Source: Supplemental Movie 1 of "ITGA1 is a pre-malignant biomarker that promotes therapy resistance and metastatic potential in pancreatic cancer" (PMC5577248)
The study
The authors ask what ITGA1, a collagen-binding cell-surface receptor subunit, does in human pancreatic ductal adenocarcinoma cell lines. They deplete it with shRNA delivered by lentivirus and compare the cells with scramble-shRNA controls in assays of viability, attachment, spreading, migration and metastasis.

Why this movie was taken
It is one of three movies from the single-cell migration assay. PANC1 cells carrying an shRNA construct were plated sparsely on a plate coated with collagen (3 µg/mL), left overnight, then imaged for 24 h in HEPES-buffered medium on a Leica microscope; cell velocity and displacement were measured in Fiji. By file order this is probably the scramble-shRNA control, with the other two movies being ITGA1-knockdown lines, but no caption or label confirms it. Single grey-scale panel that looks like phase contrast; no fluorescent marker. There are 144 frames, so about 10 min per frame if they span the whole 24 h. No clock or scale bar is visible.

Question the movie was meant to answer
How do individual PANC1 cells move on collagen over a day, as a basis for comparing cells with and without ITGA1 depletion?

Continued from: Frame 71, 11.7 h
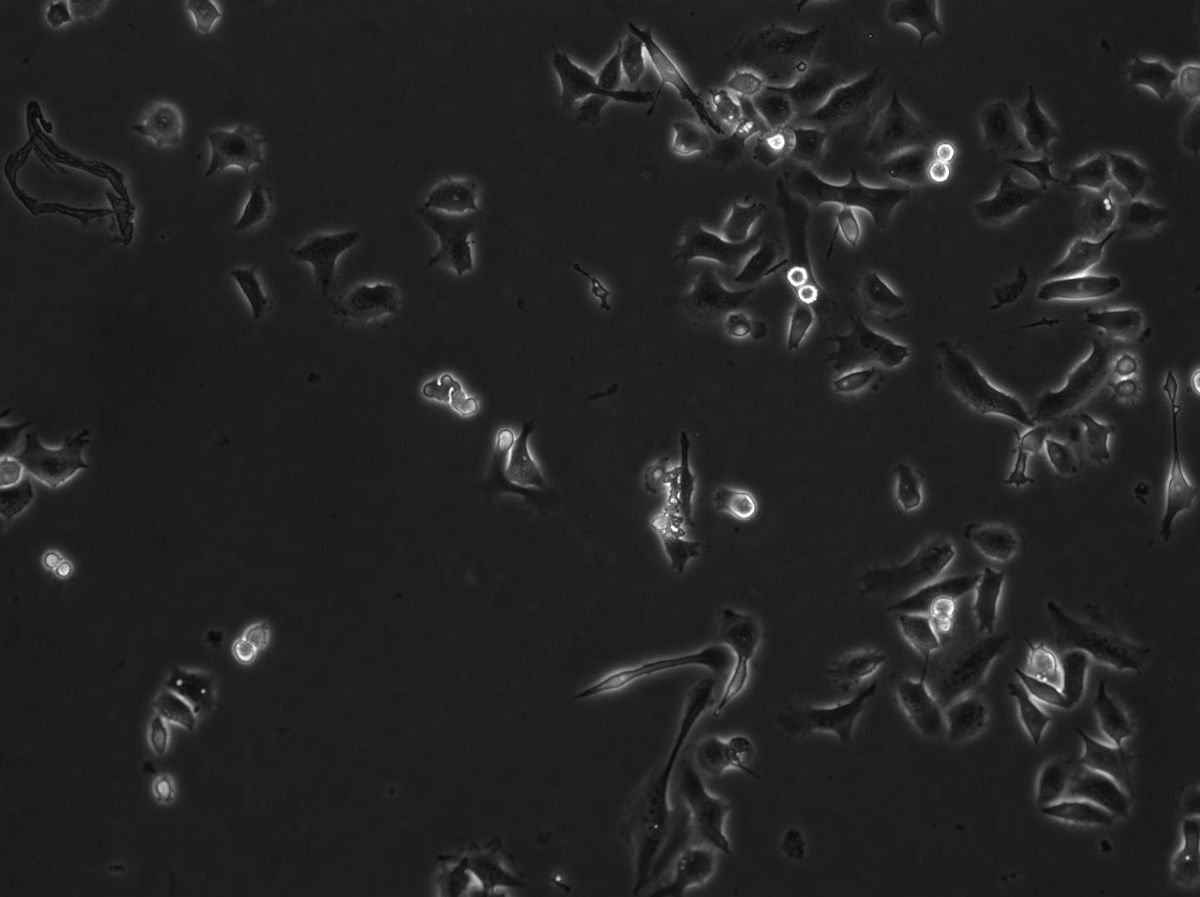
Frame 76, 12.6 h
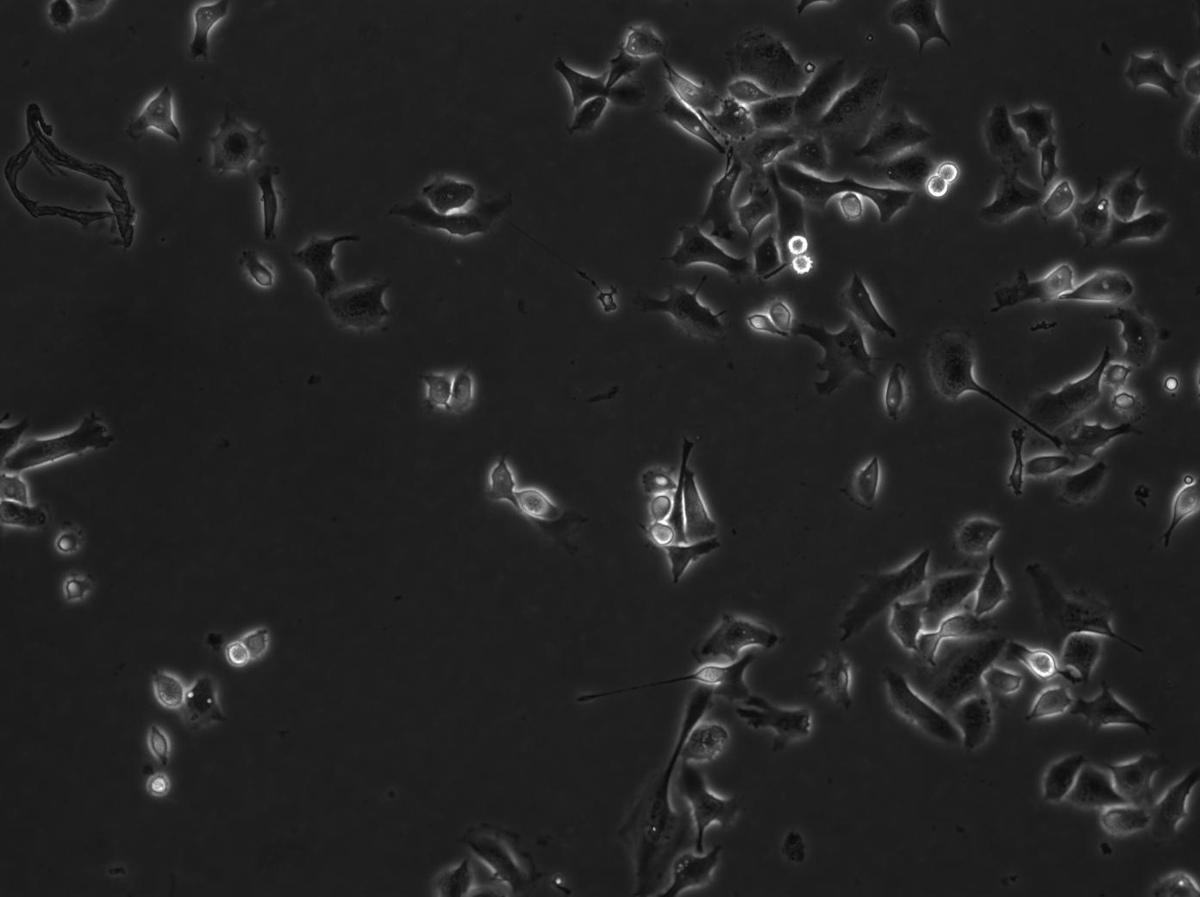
Several turbulent divisions are now resolving as daughters recover their shape and adhesion. The lobed ball left of centre settles into two bodies by 12.1 h, and they flatten side by side with a straight boundary by 12.6 h, good support for cytokinesis. The central ball's blebs subside into a few smoother round bodies, so death there looks less likely. Its round neighbour presses against an elongated cell and spreads within about half an hour, showing how fast adhesion can return. The upper cluster's bright lobes also fade, perhaps as that cell respreads. The two brightest pairs near that cluster, however, remain round, consistent with a persistent failure to re-adhere.

Rear release still separates the crawlers. In the lower centre, one cell snaps in its tail by 11.9 h, while the adjacent spindle moves its body forward and draws out a straight, anchored tail. The long cell right of centre likewise rounds its body at the end of a thinning process. The star-shaped remnant remains threaded.

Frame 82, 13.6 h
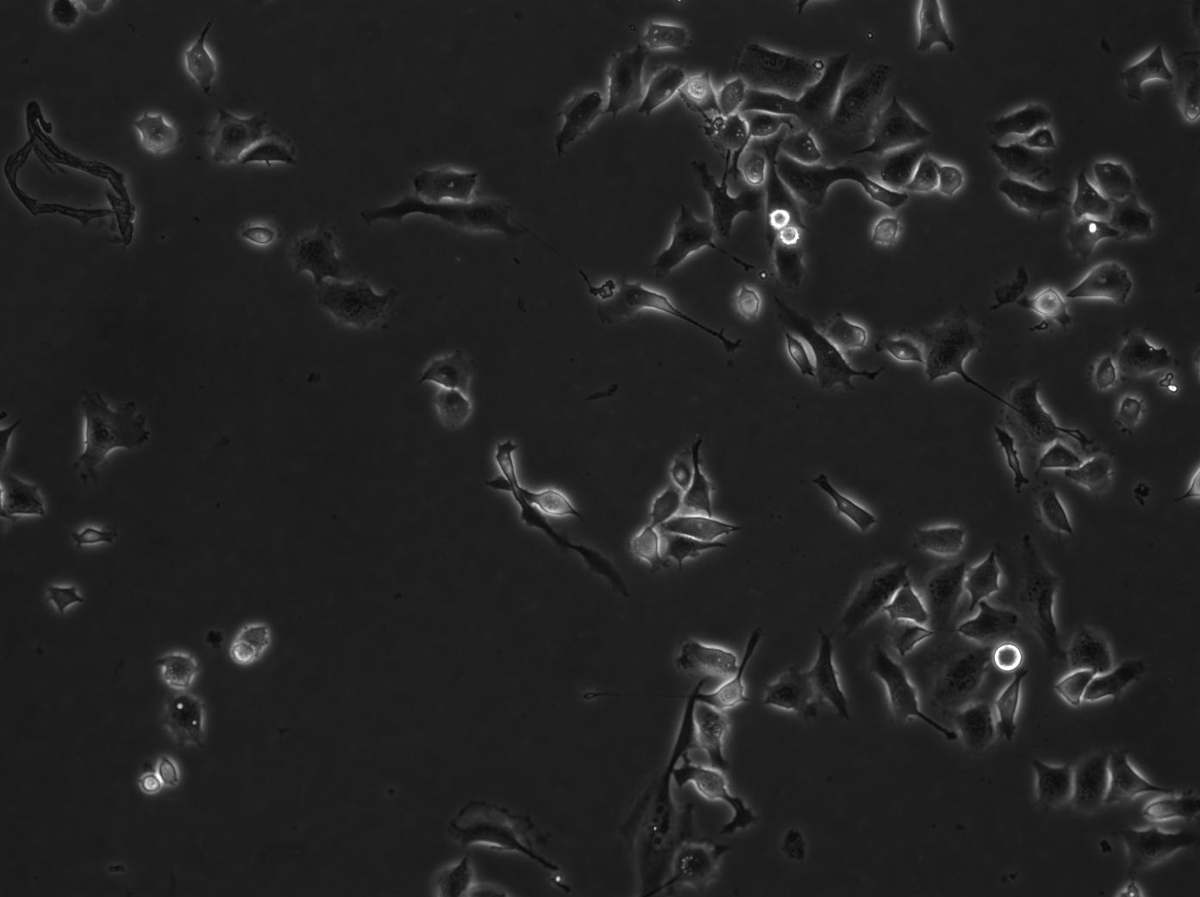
Most rounded cells that looked doubtful are regaining grip on collagen, so slow re-adhesion need not mean damage. One of the two bright pairs by the upper cluster dims and flattens from 12.9 to 13.6 h, and the central group's round bodies spread, good evidence that they survived turbulent division. This corrects my reading that both bright pairs had failed to re-adhere; the other stays tightly round. At far left, the small bodies flatten into little stars.

Rear release is again abrupt. A long cell at the left edge shortens between 13.1 and 13.3 h, then fans out broadly, as expected when freed tension lets it respread. In the lower centre, the tethered spindle's tail instead thins to a faint thread with its tip still fixed. A crawler near the star-shaped remnant reaches it, trailing a long process behind.

In the lower-right cluster, a bright cell withdraws its processes and becomes a ball by 13.4 h, probably entering mitosis.

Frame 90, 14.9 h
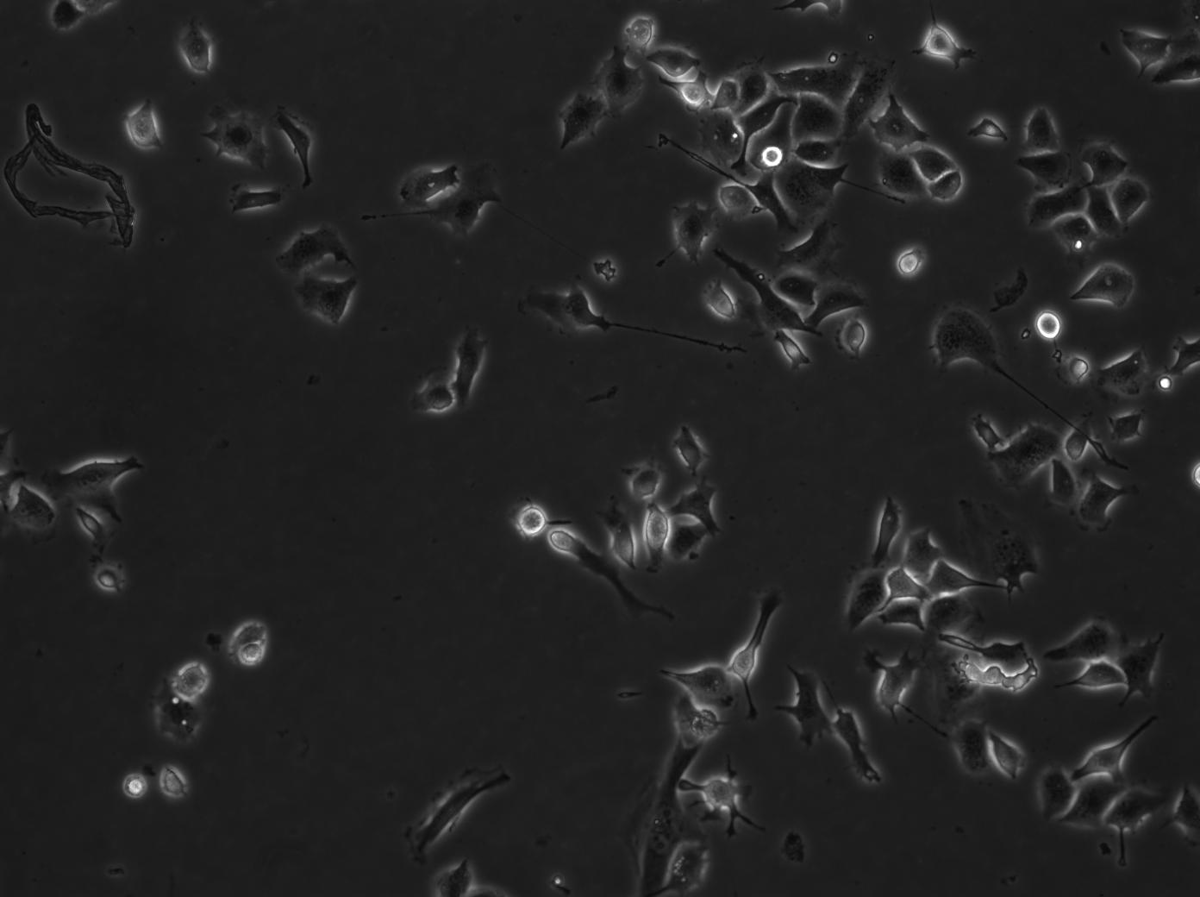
Contraction now frees several anchored cells. The lower-centre spindle's thread fails between 13.8 and 14.1 h, and its tip recoils, leaving a small piece with no visible link to the cell. The long central spindle draws its upper end in as a swollen bulb from 14.1 h and slides it past a neighbour that has rounded up. The crawler by the star-shaped remnant instead advances past it while its distal tip holds, lengthening the tail. At far left, a star-shaped spread cell elongates, pulls in its bright rear and joins the edge group by 14.8 h, so polarity can emerge quickly.

A central-group cell rounds by 14.1 h and elongates again by 14.8 h without clear division, so transient loss of adhesion fits better than completed mitosis. The lower-right ball bursts into ragged lobes by 14.8 h; turbulent cytokinesis is likely, but death remains possible. Only one member of the long-delayed bright pair is still a ball; its partner probably flattened among neighbours, weakening my idea that both were damaged.

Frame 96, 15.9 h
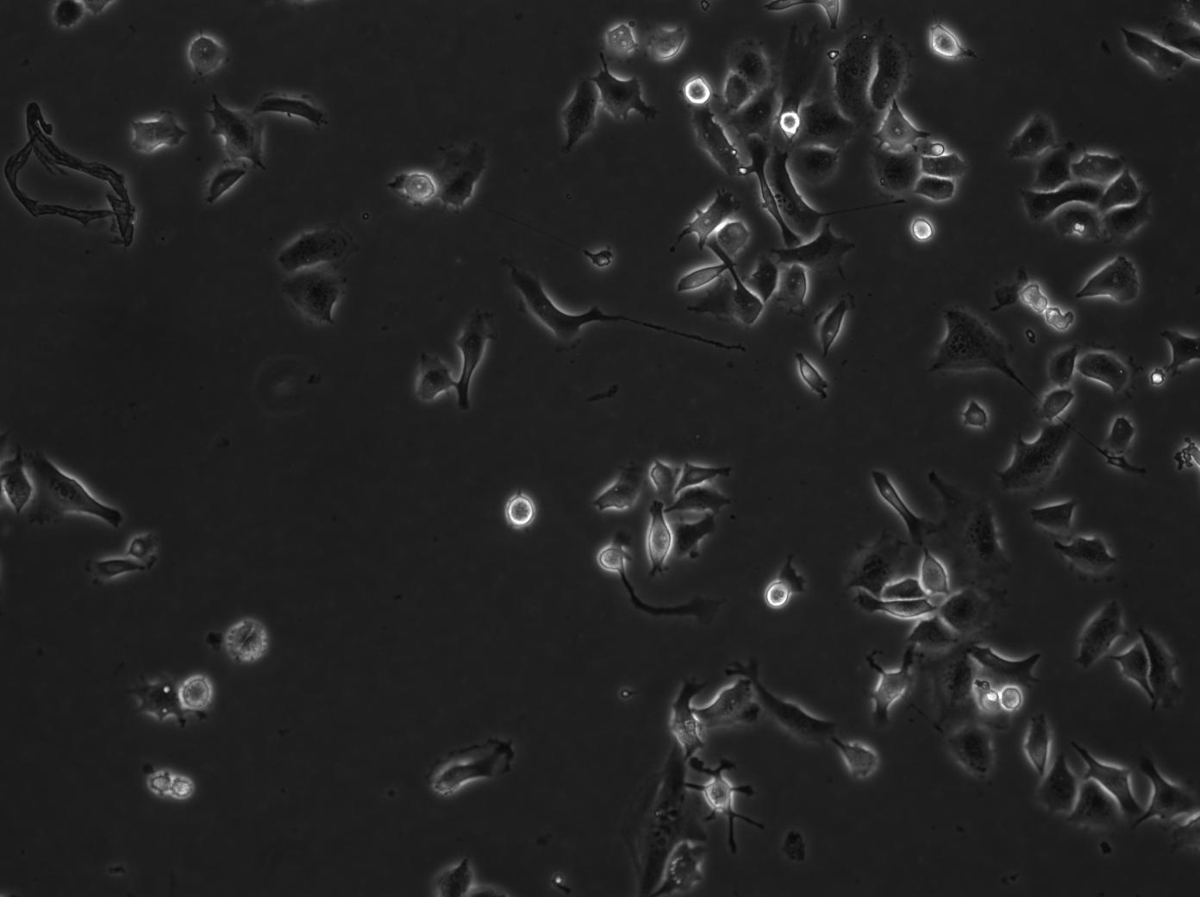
Turbulent cytokinesis is now the better reading of the lower-right cell that burst: its ragged lobes draw into a string at 15.1–15.3 h, then gather into two smooth, round bodies by 15.8 h, so death looks less likely. A long-standing ball at upper right, still whole at 15.8 h, is pinched into two ruffled bodies at 15.9 h, so it is dividing too, with the furrow forming as the cortex begins to ruffle. Another cell at the right edge is blebbing and could be dividing or dying.

Rear release and rounding coincide in the lower-centre crawler. It frees its trailing process between 15.6 and 15.8 h, then becomes a ball still holding a small remnant of its front; rising cortical tension at mitotic entry is a good candidate. The fan-shaped cell on the right spreads into a broad triangle as its tail shortens, apparently leaving a strand among its neighbours.

The crawler near the star-shaped remnant still has its tip anchored. The long central spindle's bulb slides on, leaving its round neighbour undivided.

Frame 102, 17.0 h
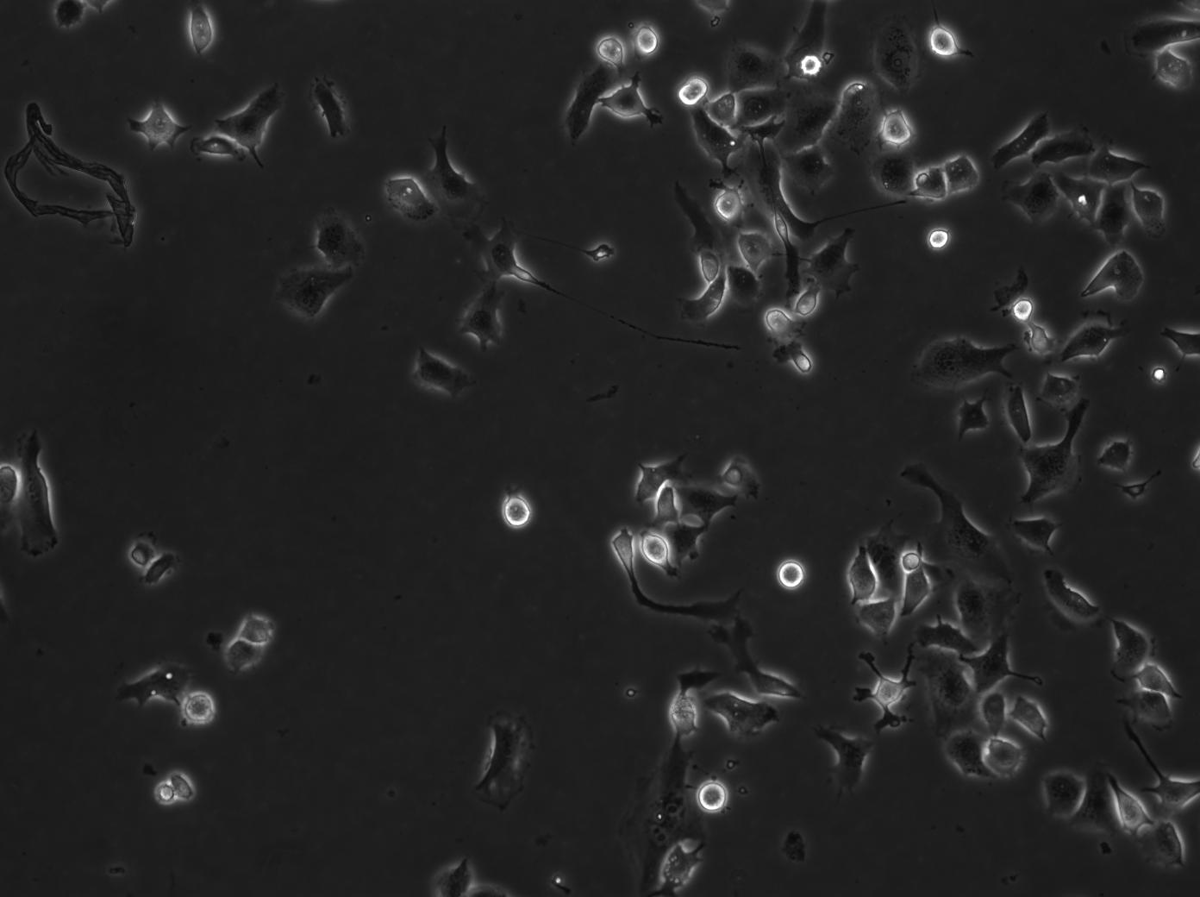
Turbulent division again ends in recovered adhesion, though slowly in some cells. The upper-right cell that had pinched in two bursts into lobes at 16.1–16.4 h, then gathers into two compact bodies by 16.8 h, one beginning to spread by 17.0 h. Furrow first and lobes afterwards marks cytokinesis rather than death. The lower-right pair that formed after similar blebbing flattens among its neighbours. At lower left, the left spindle's two daughters only now settle: one had stayed round against its half-spread sister since about 11.5 h, and they press into a single disc by 15.9 h, then lie flat side by side with a straight boundary by 16.3–17.0 h. Re-adhesion can therefore take about five hours without being lost.

The lower-centre crawler gives up its last foothold and becomes a smooth ball, as does the spiky cell below it once its retraction fibres disappear. Both probably entered mitosis, but neither has divided.

Among crawlers, the cell near the star-shaped remnant moves its body farther from its fixed tip, thinning the tail to a beaded thread: traction continues while rear release lags. The broad triangular cell on the right instead withdraws its tail by 16.4 h and elongates again, so freeing the rear allows it to repolarise.

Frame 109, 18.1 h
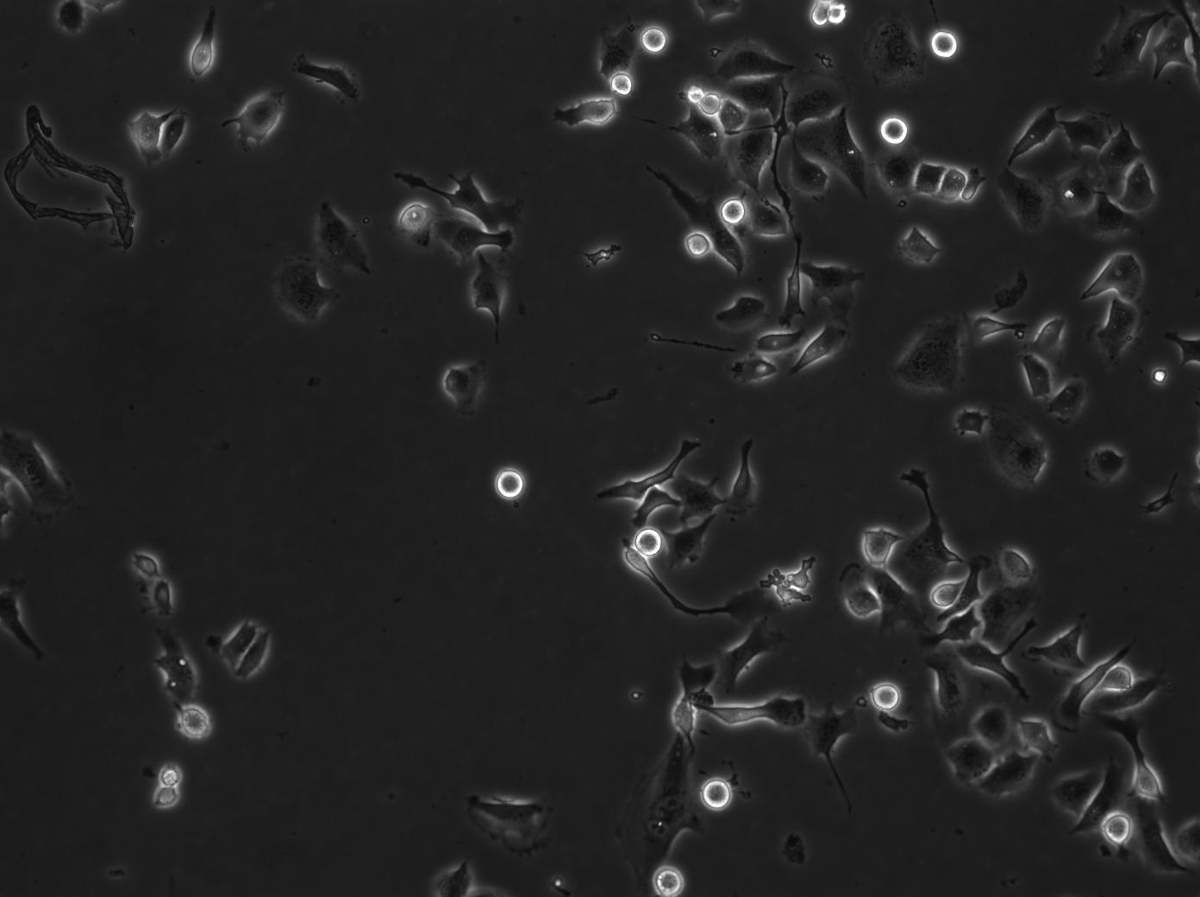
Migration and division are both working against the cells' attachments, and one crawler has now escaped by breaking its tail. The cell near the star-shaped remnant loses its beaded process, withdraws the near part and moves on. The distal length stays on the collagen, its near end beading up by 18.0 h, so the membrane tube probably failed before its adhesions did. The remnant's own thread is still faintly visible, fading toward the cell it came from. By contrast, a very flat cell on the right draws in its tapered process cleanly between 17.1 and 17.3 h and broadens, as release without tearing should allow.

Of the balls, the one between the central and lower-right groups stays smooth until 17.8 h, then becomes a ragged, branched body by 18.1 h. An upper-cluster ball bursts similarly by 17.1 h. Given earlier recoveries, turbulent cytokinesis is likely, but death remains possible. The ball beneath the lower-centre cells is still undivided. A lower-right star-shaped cell rounds between 17.5 and 17.8 h, probably for mitosis, while a bright ball at upper right spreads within about 40 minutes.

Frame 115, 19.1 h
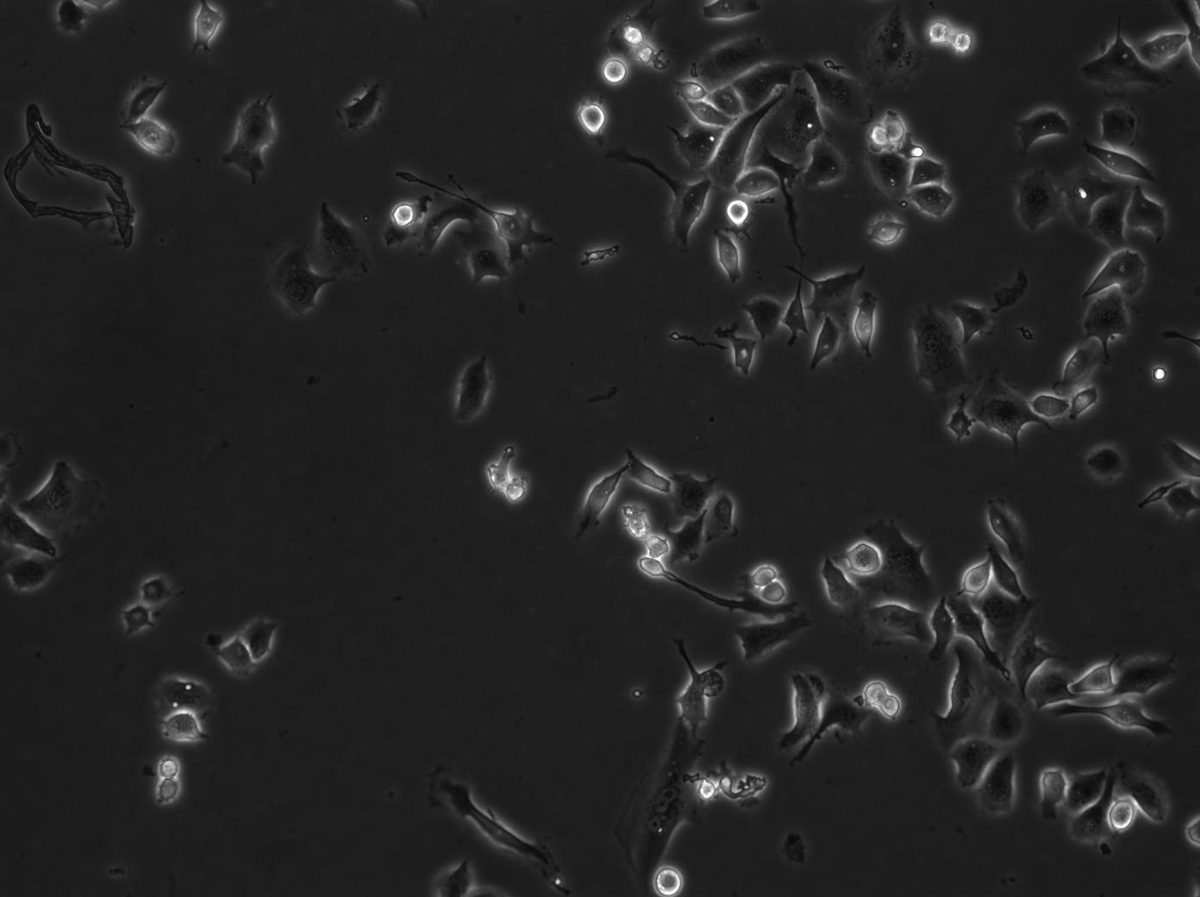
Turbulent cytokinesis and rear release again dominate this hour. The branched, ragged cell between the central and lower-right groups draws its lobes in by 18.5 h and is two smooth, round bodies by 18.6 h, so division, not death, now fits it. A ball just right of the lower-centre cells instead splits cleanly between 19.0 and 19.1 h, as does one at upper right. The isolated central ball and one in the central group burst into lobes in the same interval; both are undecided. The ball beneath the lower-centre cells erupts by 18.6 h and is still fragmented half an hour later, so death remains a serious possibility there.

Two crawlers show release followed by respreading. The tall cell of the lower-right cluster balls up its distal foot by 18.6 h, withdraws the whole process by 19.0 h and fans out broadly. A lower-centre cell recoils from its neighbour by 18.3 h, rounds, then flattens into a crescent, suggesting that freed contractile tension allows new protrusion.

